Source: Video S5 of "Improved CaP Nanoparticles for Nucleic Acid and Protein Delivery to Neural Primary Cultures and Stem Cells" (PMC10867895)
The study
The authors prepare calcium phosphate nanoparticles in a two-step protocol they call teleofection, use them to deliver nucleic acids and proteins into primary neurons and neural stem cells, and test the method in several applications, including live imaging.

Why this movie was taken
It is one of a set of close-ups of single spines or axonal structures in living primary cortical neurons (rat or mouse; not stated for this movie) transfected with a GFP reporter, with no other treatment mentioned. The file caption calls the structure a branched spine; the supplement's numbering lists Video S5 as a stubby spine and S6 as branched, so the spine class is unsure. Single panel, greyscale: white is GFP outlining the neuron. Confocal z-sections, 63x oil objective, day 25 or 65 in culture; probably shown as projections. Stated interval 2 min; the methods give 10 h recordings, but this file has 140 frames and no printed clock. No scale bar; at the stated 0.066 µm per pixel the field would be about 4.7 µm wide, if not resized.

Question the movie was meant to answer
What, if anything, happens to the shape and position of a single GFP-outlined spine over time after this transfection?

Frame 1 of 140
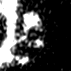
The cortical neuron has filled a dendrite and its spines with GFP, which probably spreads freely through the cytoplasm and so reports cell shape, not synaptic proteins or activity. The thick, saturated dendritic shaft gives off a thin oblique neck that widens into a large, irregular head lying alongside the shaft. In cortical neurons generally, such a head usually carries an excitatory synapse opposite an axon terminal, while the neck partly isolates its calcium and signalling molecules from the dendrite. Branched actin, turning over within minutes, pushes and reshapes the head, while adhesion and the postsynaptic scaffold hold it in place.

Here the head is well expanded and clearly necked, so this spine does not look stubby. A smaller GFP-filled lobe sits beyond the neck and may be a second head, which would fit "branched", but its link is faint and broken and it could belong to a neighbouring process. Another short protrusion lies close to the shaft further along. The grainy rims and small gaps at these edges may come from image processing, so I would not read them as filopodia or holes.

No stimulus is mentioned, so the recording tests whether a transfected neuron keeps its spines and their spontaneous remodelling. One frame cannot yet show movement.

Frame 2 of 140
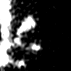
The spine keeps its head and neck but changes its outline within one interval, nominally 2 min. The broad, irregular head becomes a slimmer, oblong one that leans away from the dendrite, while the neck draws into a rounded swelling joined to the head by a narrow waist. Actin turnover in spines is known to be fast enough for this, so local disassembly at the head margin with cytoplasm redistributing toward the neck is a reasonable guess. A tilt of the head or a slight focus change could also make it look narrower, and one step cannot separate these.

The dendritic shaft, the smaller lobe and the lower protrusion all shift in roughly the same direction as the head, so most of the displacement is probably sample drift or whole-dendrite movement, not spine motility. The smaller lobe persists and now has a faint, more continuous GFP link toward the neck, which modestly favours a branched spine over a neighbouring process.

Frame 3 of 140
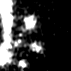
The spine rounds its head up again, and the neck below it thins. The slim, leaning head becomes a compact, angular one, having lost the tapered end that ran down toward the neck. A row of small GFP spots now marks the path back to the dendrite. The neck has probably not broken: spine necks are 50–400 nm wide (PMC4255500), often narrower than the light microscope resolves, so a thin, dim neck can look beaded after processing or slip partly out of focus.

Actin disassembly at the head's base, with cytoplasm drawn into the head, could produce this, but so could the head tilting back. The swelling I described in the neck has already split into spots, so it was probably not a stable store of cytoplasm.

The shaft and the smaller lobe hold their places almost exactly over this interval, so drift did not reshape the head; the change is either the spine's own or one of focus and processing. The smaller lobe persists with a more ragged outline, but its link is patchy again, leaving "branched" unsettled.

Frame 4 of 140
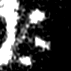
The dendrite and all three of its protrusions move together, so this interval shows mostly whole-dendrite movement or stage drift, not a spine reaching out. The head travels somewhat farther than the lower protrusion, and the upper shaft shifts more than the lower, which suggests a slight rotation or bend of the dendrite.

The head broadens from an angular block to a rounder, scalloped outline. Branched actin polymerizing at its margin could do this, but the smaller lobe also becomes more solid and the lower protrusion wider. A shared gain across three separate protrusions is better explained by a focus or brightness change than by simultaneous actin-driven growth.

The neck now appears as dim strands with two fainter spots, spaced differently from before. This supports an intact, unresolved neck over fixed cytoplasmic beads. It also weakens my suggestion of actin disassembly at the head's base. A grey patch lies between neck and lobe without clearly joining them, so branching remains unproven.

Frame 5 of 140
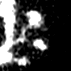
The spine's neck is intact: GFP now forms an almost continuous curved strand from the base of the head to a brighter foot at the dendritic shaft, where spots and dim strands lay before. A neck broken two or three intervals ago would be unlikely to rejoin along the same path, so the beading was probably a thin neck near the resolution and focus limits. Cytoplasm moving into the neck could also brighten it, but the lower protrusion's link to the shaft brightens too, which favours better focus on the dendrite's side.

The shaft and all three protrusions again move together, consistent with drift. The head's outline gains about a quarter in area, still within the range of its first views, and trades its scalloped margin for a smoother one, with a shoulder facing the dendrite. The scallops were therefore not lasting; fast actin remodelling or processing noise could explain them.

The smaller lobe becomes a compact oblong, yet only faint patches lie between it and the now clearer neck, which slightly weakens "branched".

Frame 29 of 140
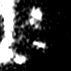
The spine has held its place on the dendrite for about 48 min at the nominal interval: since the first few frames the tip of its head has stayed at nearly the same distance from the shaft, and the lower protrusion and smaller lobe keep their places around it. Adhesion and a postsynaptic scaffold probably hold the head while its actin turns over, though GFP shows neither. The head is now about a quarter smaller in outline than at the start and the lobe about a third smaller. Real loss of volume, bleaching or defocus could each do this, although the lower protrusion stays broad.

In one recent frame a thin, beaded process ran from the head's outer base past the far side of the lobe, nearly 2 µm long at the stated scale, and was gone by the next. It could be a brief filopodium or spinule, which is known to emerge from large spine heads (PMC9895827), or a fine neighbouring process passing through focus.

The neck is faint now but was a continuous strand in several earlier frames. A dimmer strand has also joined its foot to the lobe, clearest about midway through, while the direct gap between head and lobe stays dark. That modestly favours a branched spine.

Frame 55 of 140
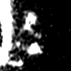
The smaller lobe has enlarged into a second head, so "smaller lobe" no longer fits. Its thin bar broadened over the first half of this interval, swelled to nearly the original head's outline for a few frames, shrank back partly, and is broad again now. Recently it has been about twice its size at 48 min and roughly 60% of the original head. Branched actin pushing out the membrane could produce this. Tilt or focus could contribute, but a general gain in brightness is a poor explanation, because the original head has changed much less and the lower protrusion has not grown.

For three successive frames in the later part of the interval, a beaded strand again ran from the original head's outer base toward the far side of the second head; a small GFP patch marks that path now. Its return along the same route makes noise less likely and suggests a fine protrusion of the spine or a thin neurite crossing here.

A bright GFP patch recurs beside the shaft, the shared foot of two strands, one to each head. That fits two necks on one base, though two adjacent spines would look similar. The original head's current slim, tapered form lies within its usual variation.

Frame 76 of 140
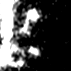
The original spine carries GFP-filled cytoplasm well down its neck: a thick stalk has run from the head's base toward the dendrite over the last few frames, and once, earlier in this interval, bright GFP already filled the whole neck. Widening of the upper neck with cytoplasm flowing in could do this; so could the neck tilting into the focal plane. Because the stalk comes and goes within single intervals, lasting growth is unproven, although the head has on average become longer and narrower than in the first hour.

The second head is a smaller, slanted block in this frame alone. It was broad one interval ago and has averaged about twice its size at 48 min, so its enlargement has lasted.

Once during this interval both necks were bright together, one running from the original head to the foot at the shaft and the other from that foot to the second head, while the direct gap between the heads has held no steady bridge. This is the clearest sign yet of one base with two necks, although overlapping neighbours remain possible.

In the last three intervals the dendrite has slid about 0.3 µm lengthwise at the stated scale, carrying both heads and the lower protrusion with it, so this is not spine motility. Both heads have persisted for nominally 150 min.

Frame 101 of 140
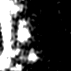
The original spine head has moved abruptly toward the dendrite in the last two frames. As the shaft and second head shifted sideways together, the head did not follow, so the distance from its tip to the shaft fell to about four fifths of what it had just been. Drift of the whole dendrite cannot explain a change in spacing. Shortening or bending of the neck by actin-myosin contraction could, and so could tilting; two frames cannot show whether it will last.

Before that the spine had already come to sit nearer the shaft than in the first hour, and its head is now usually an elongated body along the shaft. The thick stalk reappeared early in the interval, and one recent frame showed a rounder head with a swelling below it, so the stalk itself comes and goes while the longer, narrower head shape remains.

The second head stayed broad through most of these 50 min, about twice its size at 48 min, and its small pointed triangle is so far confined to this frame.

A thick GFP bridge briefly joined this head to the foot at the shaft, and thinner strands ran from the same foot toward both heads. This strengthens the case for a branched spine, although two closely spaced spines remain possible. Both heads have persisted for nominally 200 min.

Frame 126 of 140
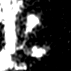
The original spine came back out at the very start of this interval: one nominal 2 min step after its closest approach, the tip was again near its previous distance from the shaft, and it has stayed there. The close approach was therefore a brief excursion, which a relaxing neck, or a tilt out and back, could produce. The recovery is incomplete when set against the first hour: the head remains nearer the shaft and is now a long teardrop tapering into the neck, a slow change that has outlasted the flicker. Some of the narrowing gap comes from the shaft looking wider, but the head has also moved relative to the second head.

The taper continues as a thin, nearly unbroken neck to the foot at the shaft, where a second, dimmer strand turns toward the other head. This fork has recurred throughout the interval, making a branched spine the better reading, although overlapping necks of two spines remain possible.

The second head regained its broad form one step after its pointed frame and has been larger here than in any earlier stretch, more than twice its size at 48 min, often with a small extension at its outer end. The original head's area has grown much less, so a general gain in signal is unlikely to explain it. Both heads persist after nominally 250 min.

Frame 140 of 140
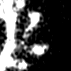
The original spine ends as it has spent the last two hours, as an elongated head tapering toward the shared foot. In the last few frames it appears first as a slim body on a thin neck, then as a thick, two-lobed stalk reaching well down toward the dendrite; the stalk bends, then thins to a short taper above dim spots. Cytoplasm moving between head and upper neck could do this, as could tilt through focus, and such single-interval changes again leave no lasting stalk.

The whole dendrite shifts sideways and back every few frames with its spines, so that displacement is drift. The second head shrinks for several frames and regains its broad form. The fork at the neck foot reappears one frame before the end, then breaks into spots, so "branched" remains the better but unproven reading; neither head looks stubby.

Both heads last all 140 frames, nominally 278 min, but they are not simply unchanged: the original head ends narrower, longer and nearer the shaft than through most of the first hour, and the second head about twice as large as at 48 min. Slow actin-based remodelling is a fair guess; a gradual change of focus or dendrite tilt could contribute. The spines persist after transfection, but without an untransfected control this cannot show that transfection has no effect.

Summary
The GFP-filled cortical dendrite carries two spine heads whose necks meet at one foot on its shaft, plus a shorter protrusion further along. In spines generally, a fast pool of actin turns over in under a minute (PMC4122166), while adhesion and the postsynaptic scaffold hold the head in place; GFP shows only the resulting shape. At the nominal 2 min interval the original head changes outline at almost every step, but its elongation in one frame barely predicts the next, and a thin spine in another of the paper's movies flickers as much, so much of this is probably imaging and processing. Slower changes stand out above it. The second head shrank by 48 min, broadened by 108 min and then stayed about twice its 48 min size, apart from single-frame dips. From about 60 to 150 min the original head became longer and narrower and came nearer the shaft, where it remained, with a closer excursion at frames 100–101. Around frames 74–77 the dendrite slid lengthwise by about 0.3 µm or somewhat more, carrying its protrusions with it; the thin-spine movie shows no matching step, so this may be local. Both heads lasted to 278 min. A 10 h recording would lengthen all these times.

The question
The movie answers this partly. The spine keeps its attachment site and its head-and-neck form throughout. Compared with frames 4–29, its head from about frame 77 onward is slimmer, longer and nearer the shaft; relative to the second head it has moved about 0.2–0.3 µm at the stated scale. Frames 99–102 show a brief further approach and return that whole-dendrite drift cannot produce. Most of the frame-to-frame displacement is drift: shaft and heads swing together about every 3.6 frames (7 min nominally), and the thin spine in the other movie follows the same cycle. Tilt, focus and processing prevent reliable measurement of volume or neck width. "Branched" fits better than "stubby": averaged over any stretch of the movie, a strand runs from one foot to each head (single examples at frames 64, 113 and 126), while the gap between the heads stays mostly dark. Two neighbouring spines remain possible. Without an untransfected control, the movie shows persistence after transfection, not absence of an effect.

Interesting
1. The two heads change size separately. The second roughly doubled between frames 21–30 and 101–120, while the first grew much less. Separate necks could keep local actin signals apart. I am fairly confident of the enlargement, moderately of the shared base. Super-resolution or electron microscopy could trace the necks; uncaging glutamate at one head while imaging actin in both would test independence.

2. The original head moved toward the shaft, partly for good and partly as an excursion at frames 100–101 that reversed within one interval. Actin-myosin tension may shorten or bend the neck. I am fairly confident of the relative movement, less so of its cause. Blebbistatin, with three-dimensional tracking against a fixed landmark, would test it.

3. A thin strand left the outer base of the original head in frame 27, and again along much the same route in frames 48–50. It may be a short-lived filopodium or spinule, fine protrusions that often arise from large spines (PMC9895827), or a passing neurite. Confidence is low. Faster imaging with a membrane label and a second marker for axons would separate these.

